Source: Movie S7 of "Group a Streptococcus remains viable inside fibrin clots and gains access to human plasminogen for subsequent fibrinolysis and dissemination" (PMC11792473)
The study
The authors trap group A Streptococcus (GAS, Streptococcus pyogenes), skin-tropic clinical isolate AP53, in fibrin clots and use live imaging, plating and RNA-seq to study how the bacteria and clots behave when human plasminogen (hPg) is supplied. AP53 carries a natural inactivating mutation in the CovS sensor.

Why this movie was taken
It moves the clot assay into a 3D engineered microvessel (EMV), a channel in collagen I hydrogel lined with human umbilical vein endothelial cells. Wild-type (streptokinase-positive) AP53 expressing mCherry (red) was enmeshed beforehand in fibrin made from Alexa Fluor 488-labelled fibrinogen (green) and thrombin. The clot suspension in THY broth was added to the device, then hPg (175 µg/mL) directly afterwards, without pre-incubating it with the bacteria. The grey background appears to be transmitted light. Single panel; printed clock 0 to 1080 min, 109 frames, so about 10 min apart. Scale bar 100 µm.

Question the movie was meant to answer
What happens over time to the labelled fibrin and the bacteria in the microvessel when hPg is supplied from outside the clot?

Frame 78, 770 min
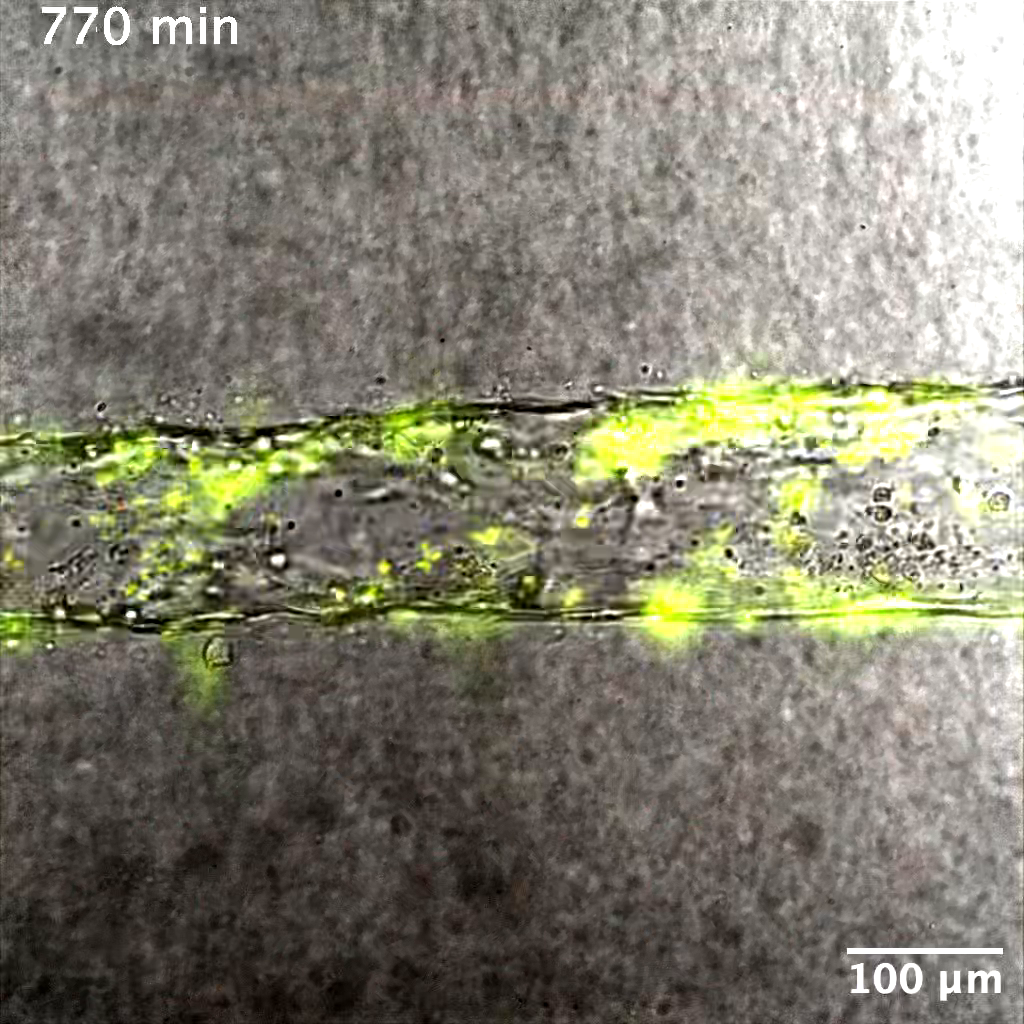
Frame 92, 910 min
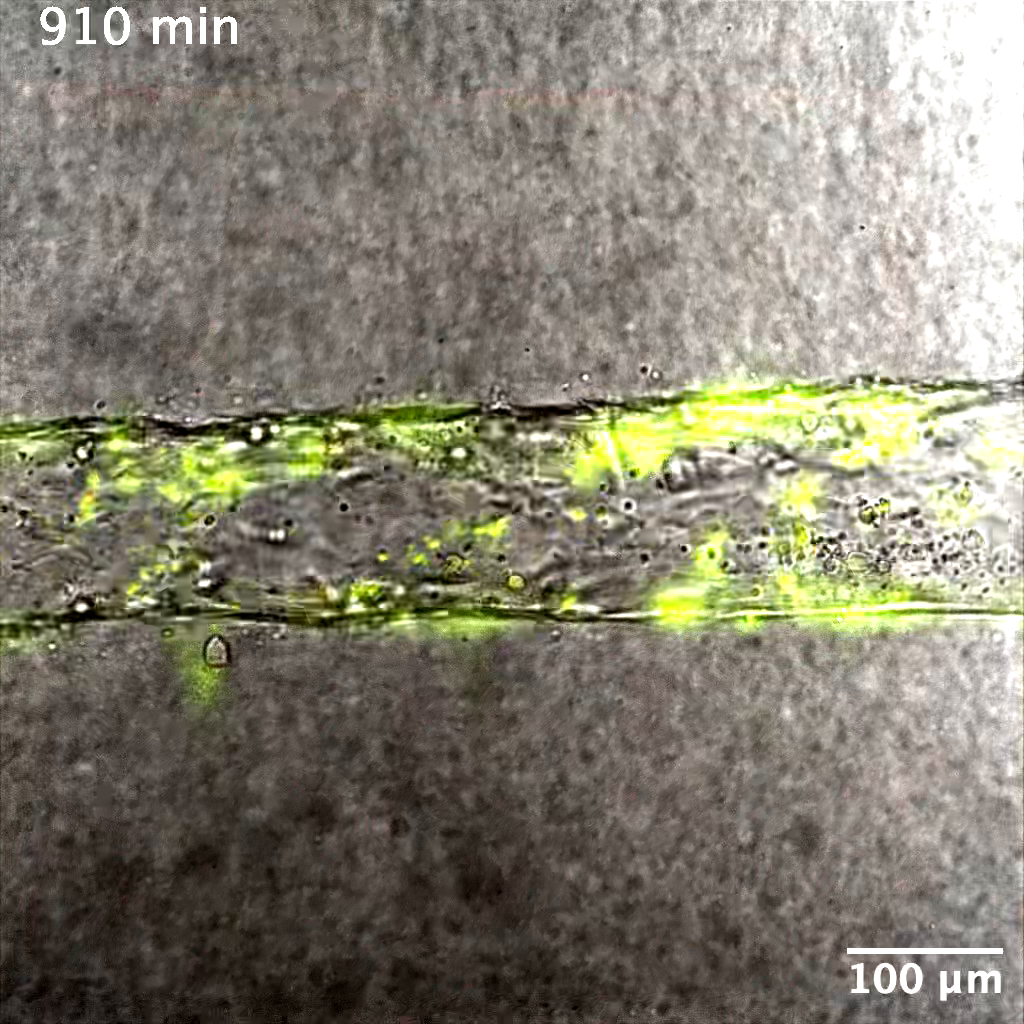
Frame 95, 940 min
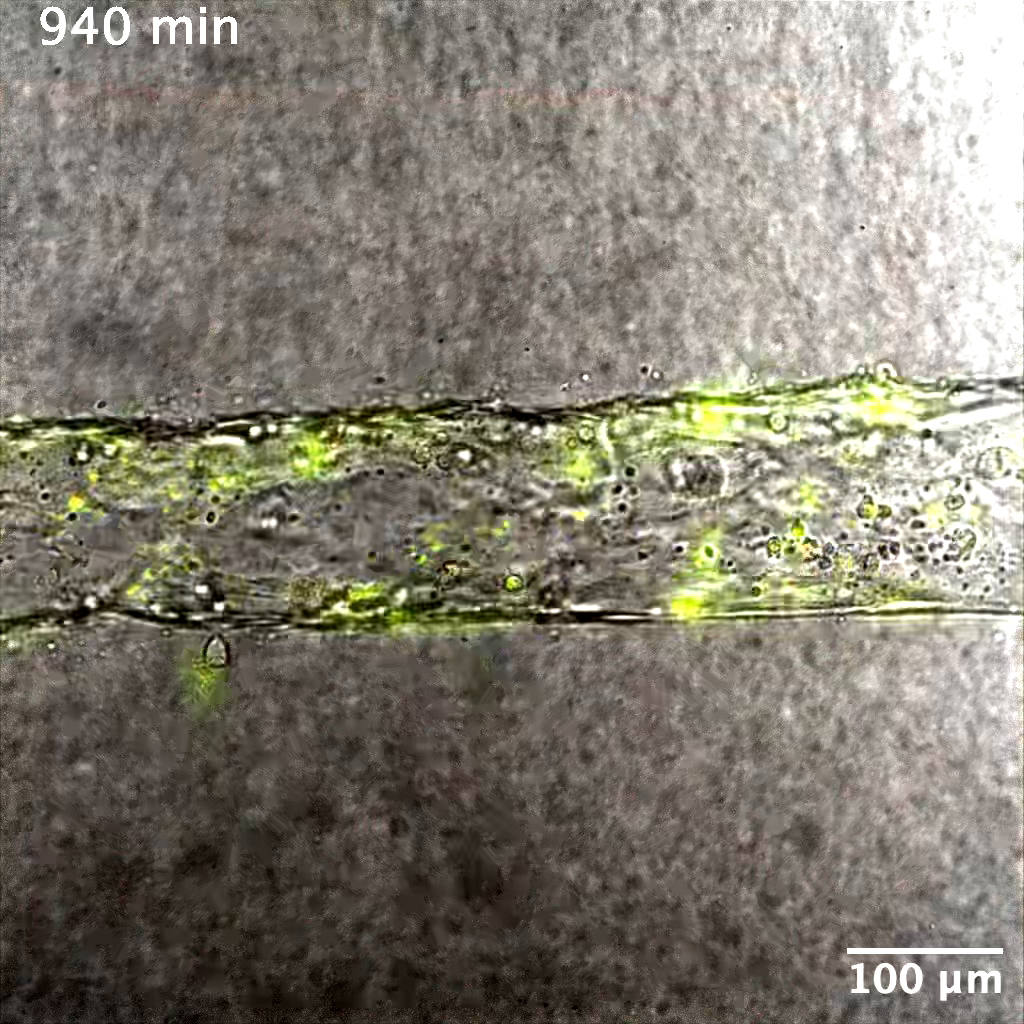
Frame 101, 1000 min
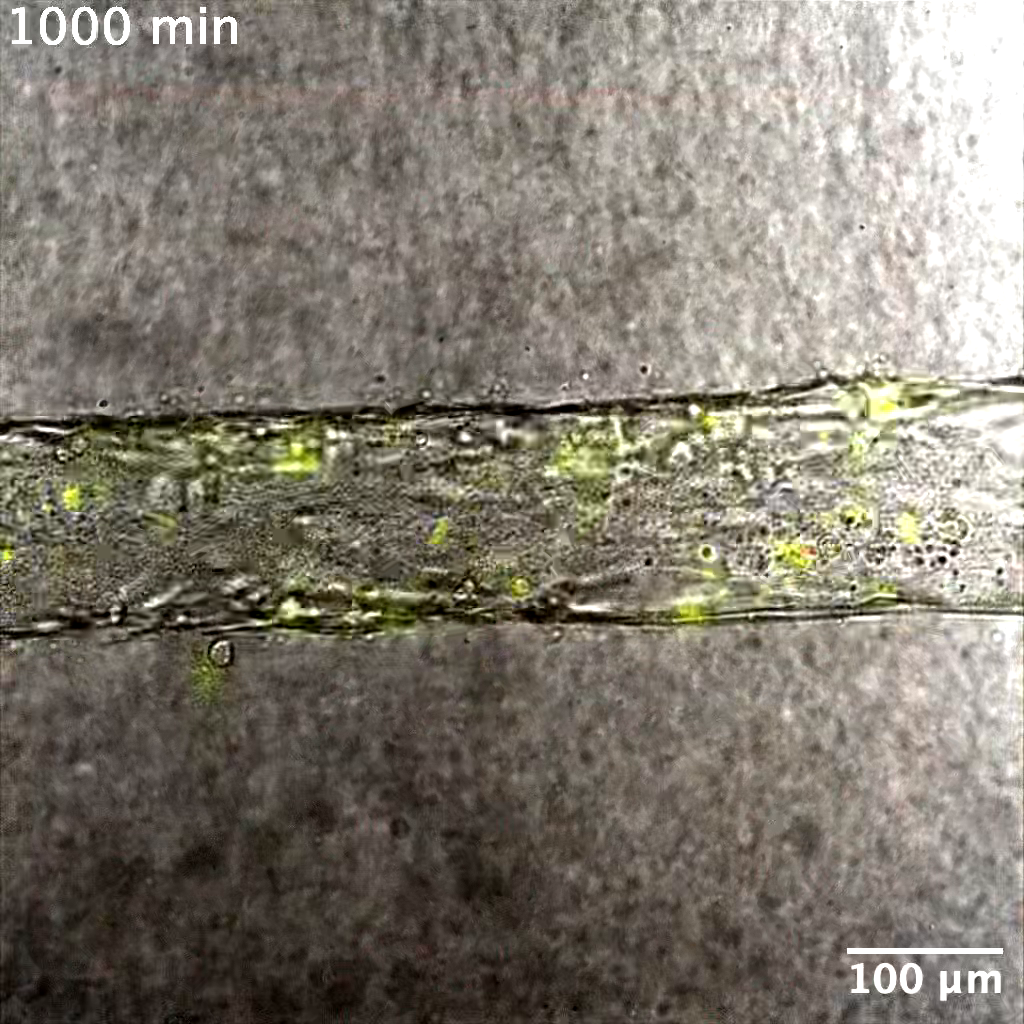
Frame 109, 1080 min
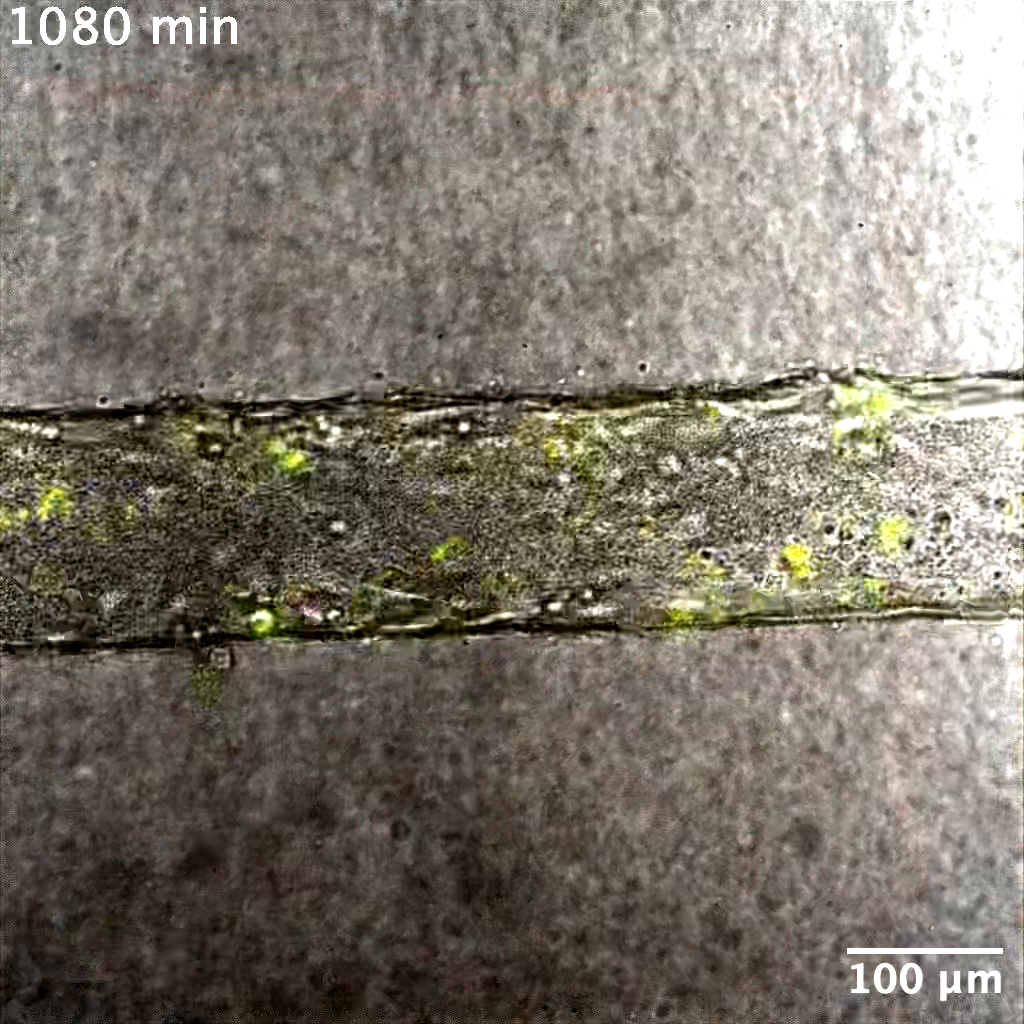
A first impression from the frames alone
Fine stippling fills a nearly clear lumen within a few frames, perhaps too fast and too even for growth from the visible foci. Seen: the lumen still has smooth areas at 950 min, but at 980 min it is evenly stippled from wall to wall, and it keeps thickening to 1080 min. No expanding halo around the known mCherry foci is visible, and the remaining clots are not swept away. Inference: bacteria may have been growing below detection or elsewhere in the device and then entered, settled or became resolvable. If so, planktonic growth could have caused lysis rather than followed it, and the apparent order of clot loss then bacterial release could be a detection effect. Exponential growth crossing a visibility threshold is the simpler alternative.

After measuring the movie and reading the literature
Fine grains fill vessel as clots dissolve
As fibrin clots dissolve in one artificial blood vessel, the channel fills within about 30 minutes with fine grains, probably bacteria, and keeps darkening; in one of two sister movies similar grains line the vessel wall shortly before the clot collapses, so 'clot dissolves first, bacteria grow after' is not yet secure.

The identity and cause of the grains were not tested: there is no mCherry proof, no plating and no mutant microvessel movie. What follows concerns one vessel (S7), with two sister movies.

The graining is real. In S7, smooth patches of lumen persist to about 950 min, are partly grained at 960, and are grained almost wall to wall by 970-980. Fine texture rises 1.5- to 3.3-fold in 5 of 6 lumen strips, while the collagen outside is steady. Independently, the left half of the lumen darkens by about 38% by 1080 min, with no change outside. A focus or display change would not do that. It is not perfectly even: it begins in patches and is stronger on the left.

Fibrin fluorescence falls steeply at 930-950 min and mean darkening starts at 946 +/- 2 min. A broken line fits twice as well as one exponential, and the late curve run backwards predicts a pre-lysis signal that is absent. So the first step looks like release, entry or mixing around clot loss, then slower thickening that may be growth. One result goes against local release: areas far from former clots darken sooner and more than areas beside them, and grain rises together at all distances. Fast mixing, or brightening as clots clear, might explain it; entry from elsewhere would too. Ten-minute sampling cannot order the earliest strips against fibrin loss, and compression and display scaling limit any reading of curve shape.

The sister movies pull in different directions. In S6, where bacteria began free, fibrin falls mainly at 280-350 min, and the lumen darkens along a clean exponential with a 43-min doubling to 500 min, then darkens suddenly for unknown reasons. In S8, grains lie along the wall above an intact clot at 980-1010 min, before its collapse at about 1020. Wall strips exceed far strips in strength (6 of 6), but a simple onset threshold does not separate them, and the wall moves. So grains precede main clot loss in 1 of 3 vessels. The reader's idea that free growth came before lysis fails as the sole account of S7's step, is not excluded below detection, and gains modest support from S8. Causation is untested.

The source paper states that rapid growth follows fibrinolysis in the dish, and its Fig 9 shows only widely spaced panels of these movies. I found no account of lumen kinetics or wall grains in the passages read there or in two related papers. S7 is mostly an expected release-and-growth event; the S8 wall grains merit follow-up by plating lumen fluid before lysis and imaging mCherry at the wall.

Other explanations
(1) Free bacteria multiplying unseen before lysis and crossing a threshold, the main account: about 25%. For: S8 grains before collapse, S6 exponential, no halo. Against in S7: one exponential fits twice as badly and overpredicts pre-lysis signal by about 5-8 SD; S7 wall bands show no clear pre-lysis rise. A sub-detection free population is not excluded.
(2) Entry by flow or from the vessel margin, independent of these clots: about 17%. For: no halo, far pixels first, left-heavy darkening. Against: no ordered front across strip onsets.
(3) Fibrin fragments or endothelial debris without growth: about 5%. Could give the first step; does not easily give 2 h more darkening after green is flat.
(4) Focus, display or codec: about 3%. Outside texture and brightness are steady, darkening is lumen-only. Codec affects apparent sharpness.

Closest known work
Nearest: PMC11792473 (opened, the source). Same: movies, strain, statement that growth is suspended in fibrin and rapid after lysis. Left as new: onset time and shape of lumen graining and darkening in S7, and the S8 grains before clot collapse.
PMC8230121 (opened, passages): same group and strain, streptokinase-dependent rapid clot dissolution by live imaging; keratinocyte wound and clot, no vessel lumen kinetics in passages read.
PMC6120194 (opened, passages): S. pyogenes AP1 in plasma clots, delayed fibrinolysis, survival by plating and live/dead; argues that lysis lets living bacteria spread. No time-lapse of order in passages read.
PMC5268773, PMC4161043: search openings only, not opened; background.

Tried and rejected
Mid-scale texture was dominated by cells and clot edges. One script gave no output. A strict no-green mask left almost no pixels and was loosened. Varying-mask attenuation agreed but was not relied on. S8 lumen darkening reaches only 0.12: exponential doubling 24 min, rms 0.004, against 0.006 for a broken line; too short to tell a growth law. S6 texture falls after 500 min as the lumen goes dark, so texture is not a density measure. Red excess could not identify grains. S1 DIC texture fell at collapse, and is no test of growth.

